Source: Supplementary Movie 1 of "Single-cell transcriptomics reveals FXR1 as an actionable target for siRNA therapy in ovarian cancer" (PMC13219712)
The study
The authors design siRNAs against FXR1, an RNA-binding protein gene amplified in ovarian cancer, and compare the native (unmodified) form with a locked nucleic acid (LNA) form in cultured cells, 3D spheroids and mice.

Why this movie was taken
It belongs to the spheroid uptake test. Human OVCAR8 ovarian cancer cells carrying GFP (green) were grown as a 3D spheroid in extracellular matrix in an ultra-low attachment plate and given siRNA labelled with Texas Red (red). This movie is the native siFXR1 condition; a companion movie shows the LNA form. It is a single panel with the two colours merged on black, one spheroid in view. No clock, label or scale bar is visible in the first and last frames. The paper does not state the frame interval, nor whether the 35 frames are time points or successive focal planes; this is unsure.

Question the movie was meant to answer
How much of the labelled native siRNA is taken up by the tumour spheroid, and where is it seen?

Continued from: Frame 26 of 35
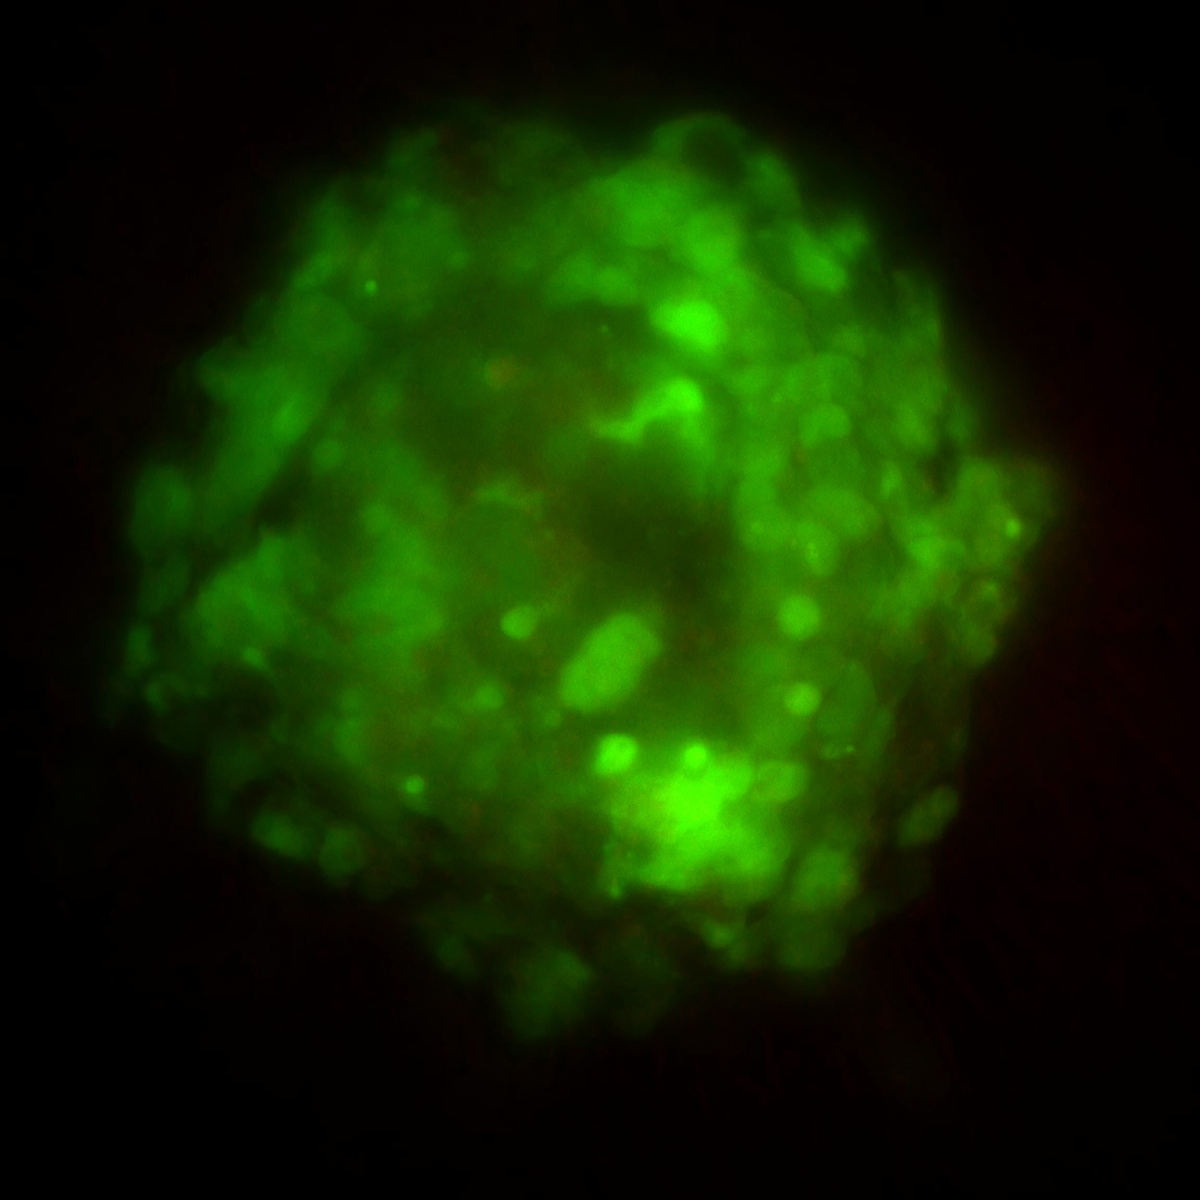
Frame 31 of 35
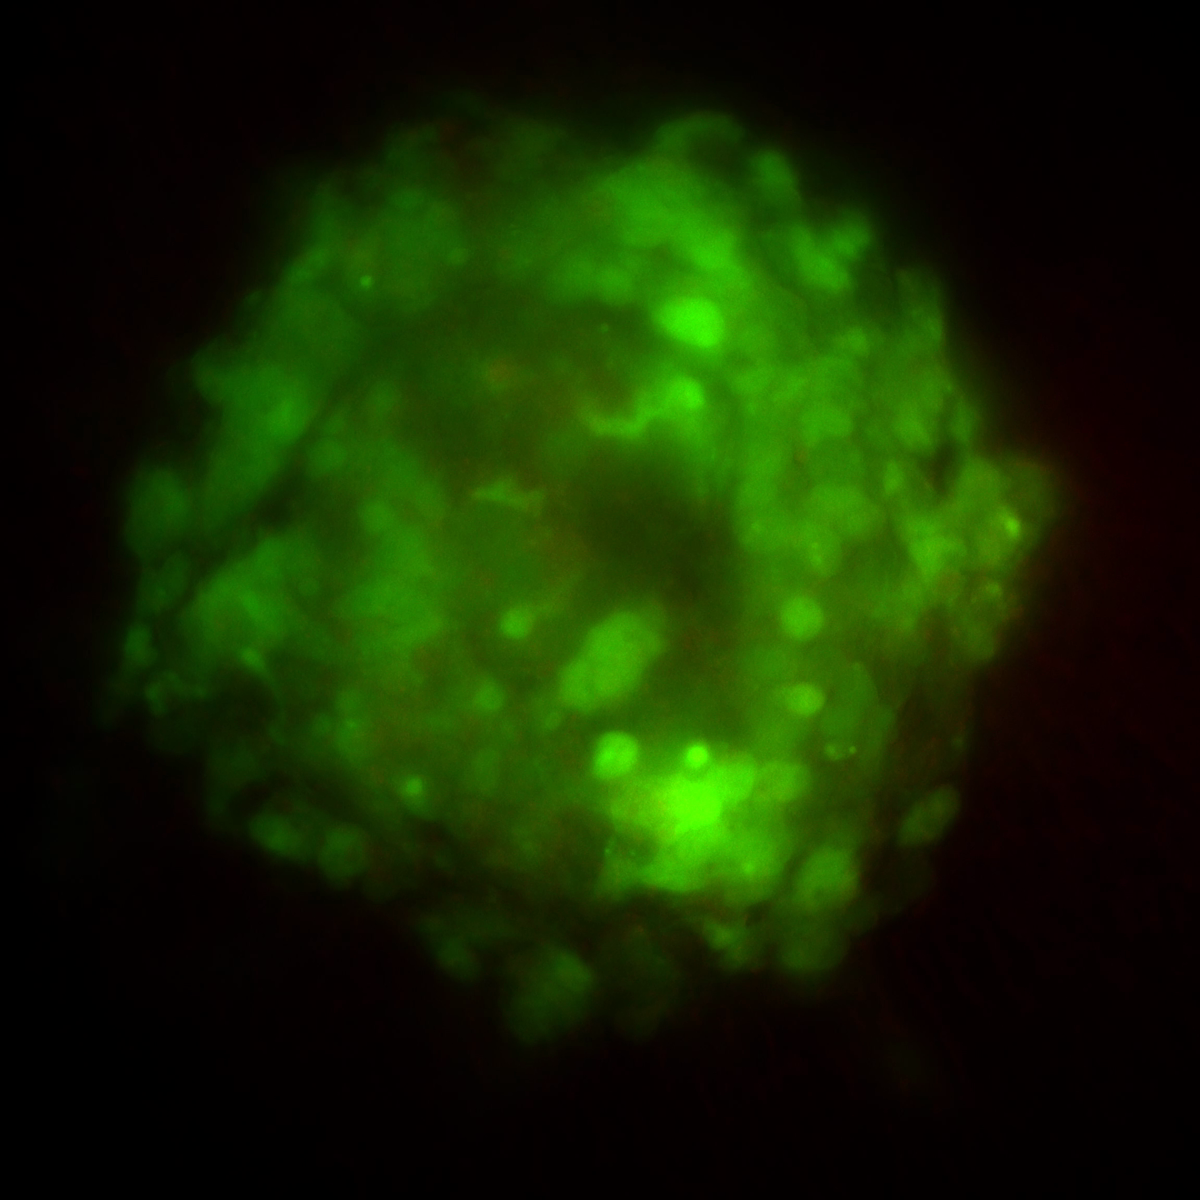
The spheroid stays cohesive, and one more small GFP-positive body, below the lower GFP-rich mass, vanishes in a single step between frames 29 and 30. The elongated cell, sharp for many frames, gradually develops a softer, indented outline and patchier GFP. This could be surface blebbing or contraction, or the focus nearing the cell's upper or lower surface. The inward strand of the former horseshoe cell thins and dims, and the small teardrop-shaped body fades. The cell capping the lower GFP-rich mass becomes rounder and fuller but stays uneven inside, as a swelling cell or another level of the same cell might. Slow drift in depth and a general fall in GFP brightness fit these gradual changes; the one-step loss does not need either. The thin interior strip persists, consistent with a flattened cell edge, though a fragment is possible.

The Texas Red-tinted body is slightly fainter, with no spread to its neighbours. The diffuse label keeps rising, however, most clearly in the flank lobe and outer rim and in the matrix or medium beside them. This is progressive but uneven, as expected if label reaches the margin first. It still does not resolve into loaded cells, so binding, extracellular siRNA and uptake cannot be told apart.

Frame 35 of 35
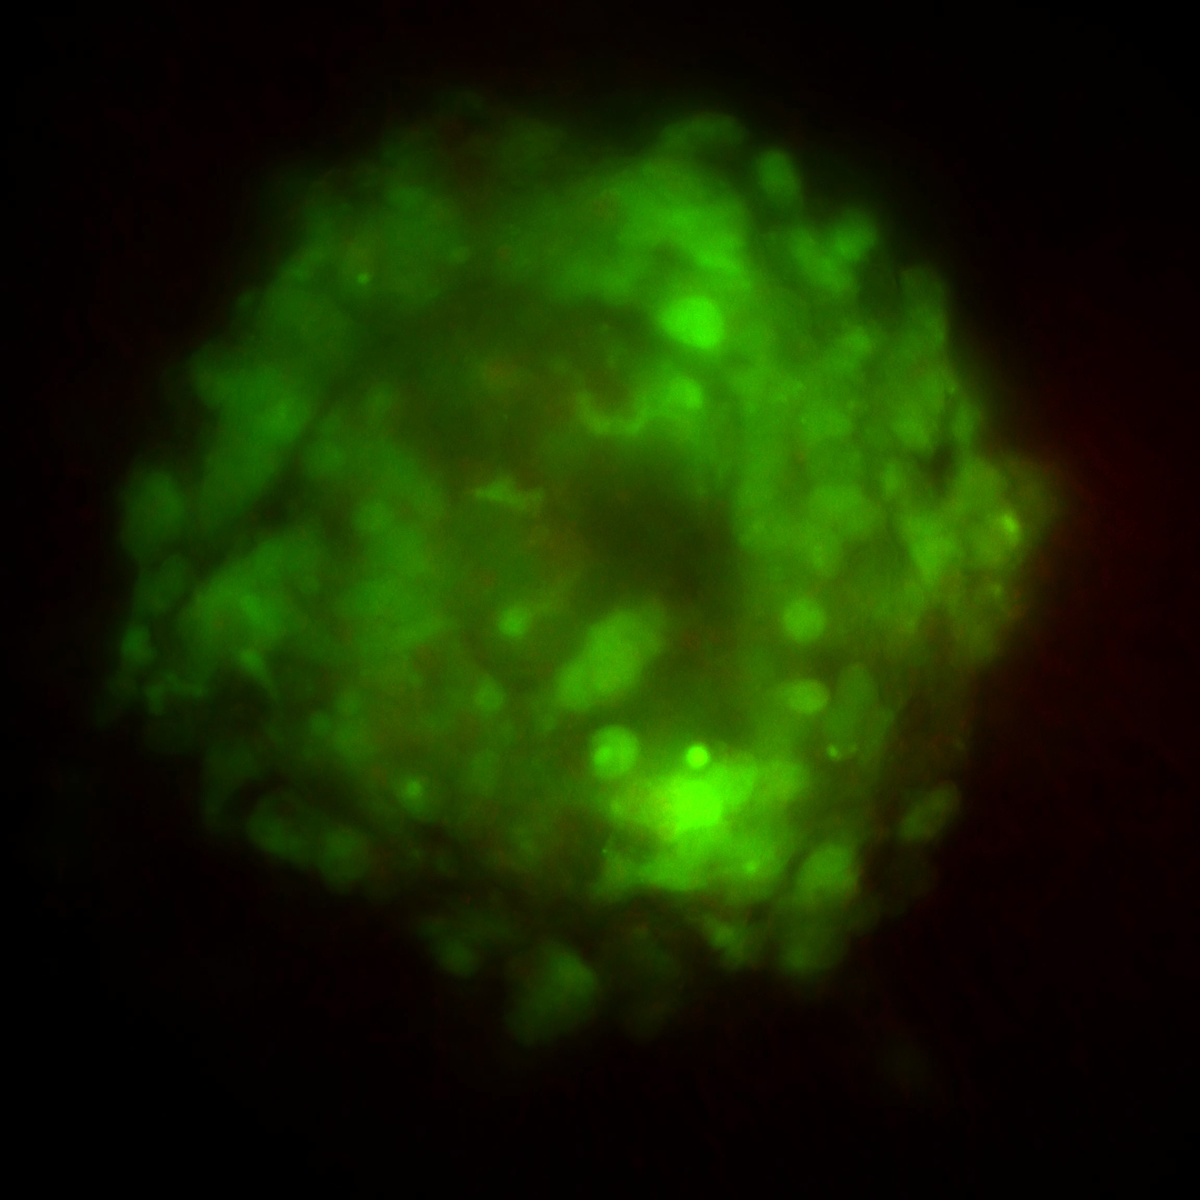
The spheroid stays cohesive to the end, but a dim rounded cell on the flank beside the gap loses its GFP in one step between frames 33 and 34. The former horseshoe cell's inward strand dims into a faint curve. The cell capping the lower GFP-rich mass becomes larger, rounder and paler, still uneven inside, while the small round body beside it sharpens; swelling or a change of depth could explain the cell. Slow focus drift is probably superimposed on a time series in which scattered cells or fragments lose their contents.

Texas Red is clearly higher than at the start: about one and a half times across the spheroid, more than twofold in its outer rim and twofold in the flank lobe, while average GFP has fallen by about a tenth. Bleed-through cannot cause that rise. Label in the surroundings has also risen, most beside the lobe, so part of the gain is probably unbound siRNA in medium or matrix, or background. The lobe gains more than the space beside it, consistent with some binding or uptake there. No cell is convincingly filled. In another ovarian cancer spheroid study, siRNA without a carrier was not internalised (PMC10630948); whether a carrier was used here is not known. The merge cannot measure FXR1 silencing.

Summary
OVCAR8 cells adhere into a spheroid, which siRNA must penetrate through matrix and narrow intercellular spaces. To silence FXR1, it must then enter cells, escape endosomes and load Argonaute. GFP marks the cells; Texas Red follows the label through the delivery steps only.

The frame interval is unknown, so only frame numbers can be given. The spheroid stays cohesive from frame 1 to 35, with a persistent GFP-poor gap, and its visible structures move outward by about 2 percent between frames 6 and 31. Scattered GFP-positive cells or fragments lose their signal in one step: a bright marginal cell and an interior body (frame 4), bodies near the lower margin (frames 7, 8 and 15), cells beside the gap (frames 17 and 34) and one in the flank lobe (by frame 25), among others. These losses strongly favour a time series. Slow focus drift probably explains many gradual changes, including part of the vacuole-like cell's passage from ring to horseshoe (frame 11), wavy strand (frame 26) and faint curve (frame 35). Texas Red is flat to about frame 11, then rises to the end while average GFP falls by about a tenth.

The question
Native siRNA label is weak but increasing. Across the spheroid it rises about one and a half times, more than twofold in the outer rim and twofold in the flank lobe, but only slightly in the deep interior. Local signals are a weak patch near the upper margin (frame 1), a spot in the upper cell mass (peak frames 10 to 11), a speck near the lower margin and one tinted interior body (clearest frames 24 to 30). No cell is convincingly filled. Label also rises outside, most beside the flank lobe, so much of the gain could be unbound siRNA or background.

The movie answers partly: it shows late, mainly marginal and sparse label. Changing GFP cannot explain the rise, but steady bleed-through and out-of-focus light still blur the absolute amount, and the merge cannot place label inside cells. The companion LNA movie shows many strongly labelled patches by its frame 10, but dose and exposure are not stated and its display changes abruptly between frames 13 and 14, so the two cannot be compared as measured uptake. Neither colour reports FXR1 silencing.

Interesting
First, the one-step GFP losses, some leaving a remnant (frames 4 and 17), suggest that dying cells or fragments rupture one by one. Losses greatly outnumber gains at this speed. I am confident of the losses, moderately so of rupture; detachment is the alternative. Similar losses occur in the LNA movie, so they need not depend on the native siRNA; light damage or ordinary death inside spheroids could do it. A membrane dye, a viability dye and untreated or non-targeting controls would test this.

Second, Texas Red rises most in the rim and flank lobe, as if label arrives from outside faster than it reaches the core. Confidence is moderate for the rise and low for uptake, because the surroundings brighten too. Washing, free-dye and unlabelled controls, and confocal sections with endosome markers would separate binding, uptake and background.

Third, the Texas Red-tinted body gains label contrast from about frame 16 to 26 while its GFP stays level and then falls. Leaky dying cells may trap label more readily than healthy ones, making some signal non-productive. Confidence is low, as focus drift or autofluorescence is possible. Separate channels, focal stacks at each time and a viability dye would test it.

